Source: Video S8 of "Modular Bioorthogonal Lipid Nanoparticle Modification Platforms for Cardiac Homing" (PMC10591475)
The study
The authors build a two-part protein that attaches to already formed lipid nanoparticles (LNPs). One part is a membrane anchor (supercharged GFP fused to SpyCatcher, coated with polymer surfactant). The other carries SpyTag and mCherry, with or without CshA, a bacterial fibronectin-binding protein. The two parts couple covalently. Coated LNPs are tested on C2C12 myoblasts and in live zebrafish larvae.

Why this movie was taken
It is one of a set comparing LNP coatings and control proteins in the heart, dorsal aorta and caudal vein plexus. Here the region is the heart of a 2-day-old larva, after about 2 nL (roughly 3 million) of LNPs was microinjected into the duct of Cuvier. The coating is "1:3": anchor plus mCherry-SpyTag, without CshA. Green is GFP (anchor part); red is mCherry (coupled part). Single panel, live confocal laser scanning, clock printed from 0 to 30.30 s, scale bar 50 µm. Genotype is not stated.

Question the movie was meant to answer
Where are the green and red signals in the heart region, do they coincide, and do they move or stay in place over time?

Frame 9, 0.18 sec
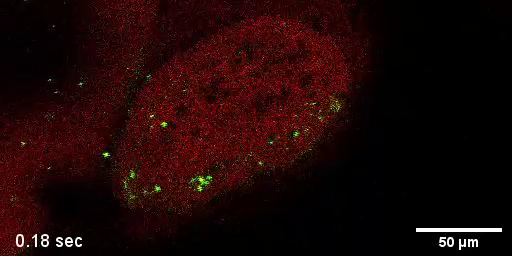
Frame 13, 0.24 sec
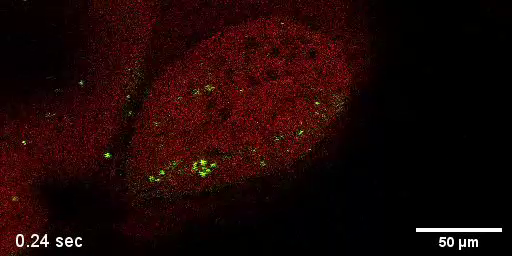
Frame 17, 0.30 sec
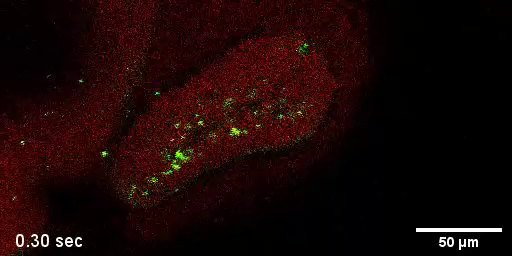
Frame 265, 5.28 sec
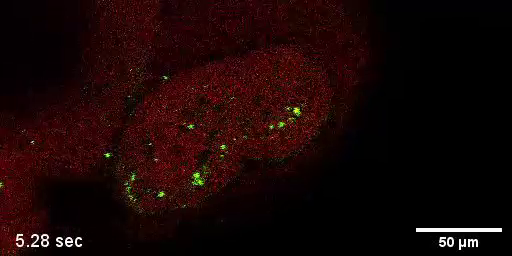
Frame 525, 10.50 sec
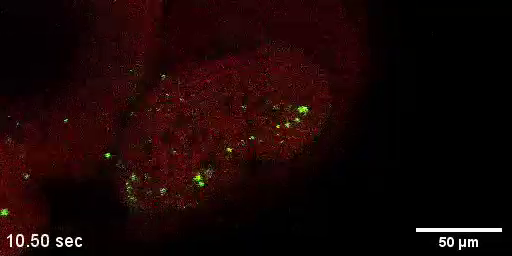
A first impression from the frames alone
Held clusters line one side of the chamber and largely spare the opposite wall. Seen: at full diastole (0.18, 0.84, 2.58, 6.06, 11.28, 18.18, 25.14 and 30.30 s) persistent clusters occupy the lower-left end, lower wall and far end, while the upper long wall is nearly bare. Established: shear and endocardial cell state differ between curvatures of the looping zebrafish heart. Inference: without CshA, retention may depend on local flow, on a subset of lining cells, or on where particles first hit after injection. Because the section is single, lining above and below it is not sampled equally.

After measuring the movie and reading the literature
Particles stick to one side of heart lining
In one optical slice through one beating larval zebrafish heart, lipid particles without the heart-binding protein stay fixed along one side of the filled chamber for 30 seconds while the opposite side stays almost bare, but whether this holds around the whole chamber or in other fish could not be tested.

What cannot be tested comes first: this is one larva and one optical section. No second heart with this coating, no 3D data, no flow map and no chamber label exist, so the cause of the pattern is open.

What is seen is firm. When frames are sorted by heartbeat phase, green clusters reappear at the same wall positions at every filling. Persistent green occupies 12 of 18 lower sectors of the chamber shell and 1 of 18 upper sectors, and the bias holds at four thresholds (14 v 4, 12 v 1, 11 v 1, 9 v 0). Bright pixels are 15.7 times denser below, with lower exceeding upper in 128 of 128 filling frames. Eight chosen clusters are found in 62 to 66 of 66 beats, eight upper control points in 0 to 13.

The gated images add a thin dark line inside the red edge on both sides, about 13 to 16 um in, also visible in the protein-only heart S17. I infer that this is endocardium, with red-filled cardiac jelly outside it. Most clusters lie on or near this line. It is visible on the bare side too, so poor focus is an unlikely cause. No marker confirms the layer, and line finding failed at some positions.

Three measurements speak against a simple "one side holds, the other is spared". At contraction, 1 to 5 clear repeatable spots enter the upper half against 6 to 16 below, with up to 36% of the summed spot height, including one at the upper far end. S11, the 1-LNP heart, cut at a grazing plane, has held spots across its face (16 upper, 31 lower; bright ones 5 and 6). S5, the CshA heart, has a continuous, mildly uneven rim (17.0 v 22.9). So 0 of 2 comparison hearts clearly repeats it, though coating and, for S11, plane differ. In favour of a wider bias, the lower side stays the majority in every phase.

Patchy retention in a few cells or aggregates seen through one section is my preferred reading (55%). A reproducible regional effect of flow or endocardial state is possible (25%): regional fibronectin synthesis and sided matrix are known near this age. First contact or settling (15%) and optics (5%) remain.

The paper shows the same dots in Fig. 6b but discusses only reduced retention and colocalization. I found no report of one-sided particle retention on heart lining in a limited search of titles and abstracts. Gated 3D maps with an endocardial marker in several larvae would settle it.

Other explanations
1. Reproducible regional biology (flow, curvature, fibronectin or an endocardial subset), about 25%. For: strong stable contrast, lower majority in all phases; fibronectin1b synthesis is regional near the valve canal at 48 hpf (PMC4894956). Against: n = 1 larva; chamber unlabelled; S5 rim continuous, S11 not clearly one-sided, though both differ in coating and S11 in plane. 2. First-contact or settling effect of injection, inflow or mounting, about 15%. For: large aggregates could lodge or settle on one side. Against: nothing measured; no orientation or timing data. 3. Optical artefact, about 5%. Against: similar red and a visible lining line on the bare side. 4. Free particles only appearing held: rejected by recurrence in 62-66 of 66 beats.

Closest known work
Nearest: PMC10591475, the source (opened): the same dots are pictured in Fig. 6b; new here are the beat-gated count, the side comparison and the position on an inner line. PMC4894956 (opened): regional flow-controlled endocardial fibronectin1b near the valve canal; no particles. PMC8752364 (opened): sided matrix thickness between endocardium and muscle, kept in the atrium at 50 hpf; no particles. PMC9665412 (opened): no match for endocard, heart, cardinal or cardiac; its abstract reports selective association with scavenger endothelium in the caudal vein, so uneven endothelial retention is known outside the heart. PMC8384253 (opened): zebrafish endothelial vesicles; only one passage on macrophages returned. PMC5769631 (abstract opening only): directional shear on endocardium.

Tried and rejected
Focus/illumination as the cause; clearance or bleaching over 30 s (same side bias in both halves, although bright coverage fell from 5.96 to 4.88% below and 0.44 to 0.24% above); free particles counted as held. Threshold choice: bias holds at four thresholds. Phase-gating choice: medians of randomly drawn frames also give 0 upper and 186-376 lower pixels above 8, so gating does not create it. Whole-lining sparing: not upheld. Atrium or ventricle from the contraction wave: edge tracking too noisy, left open.

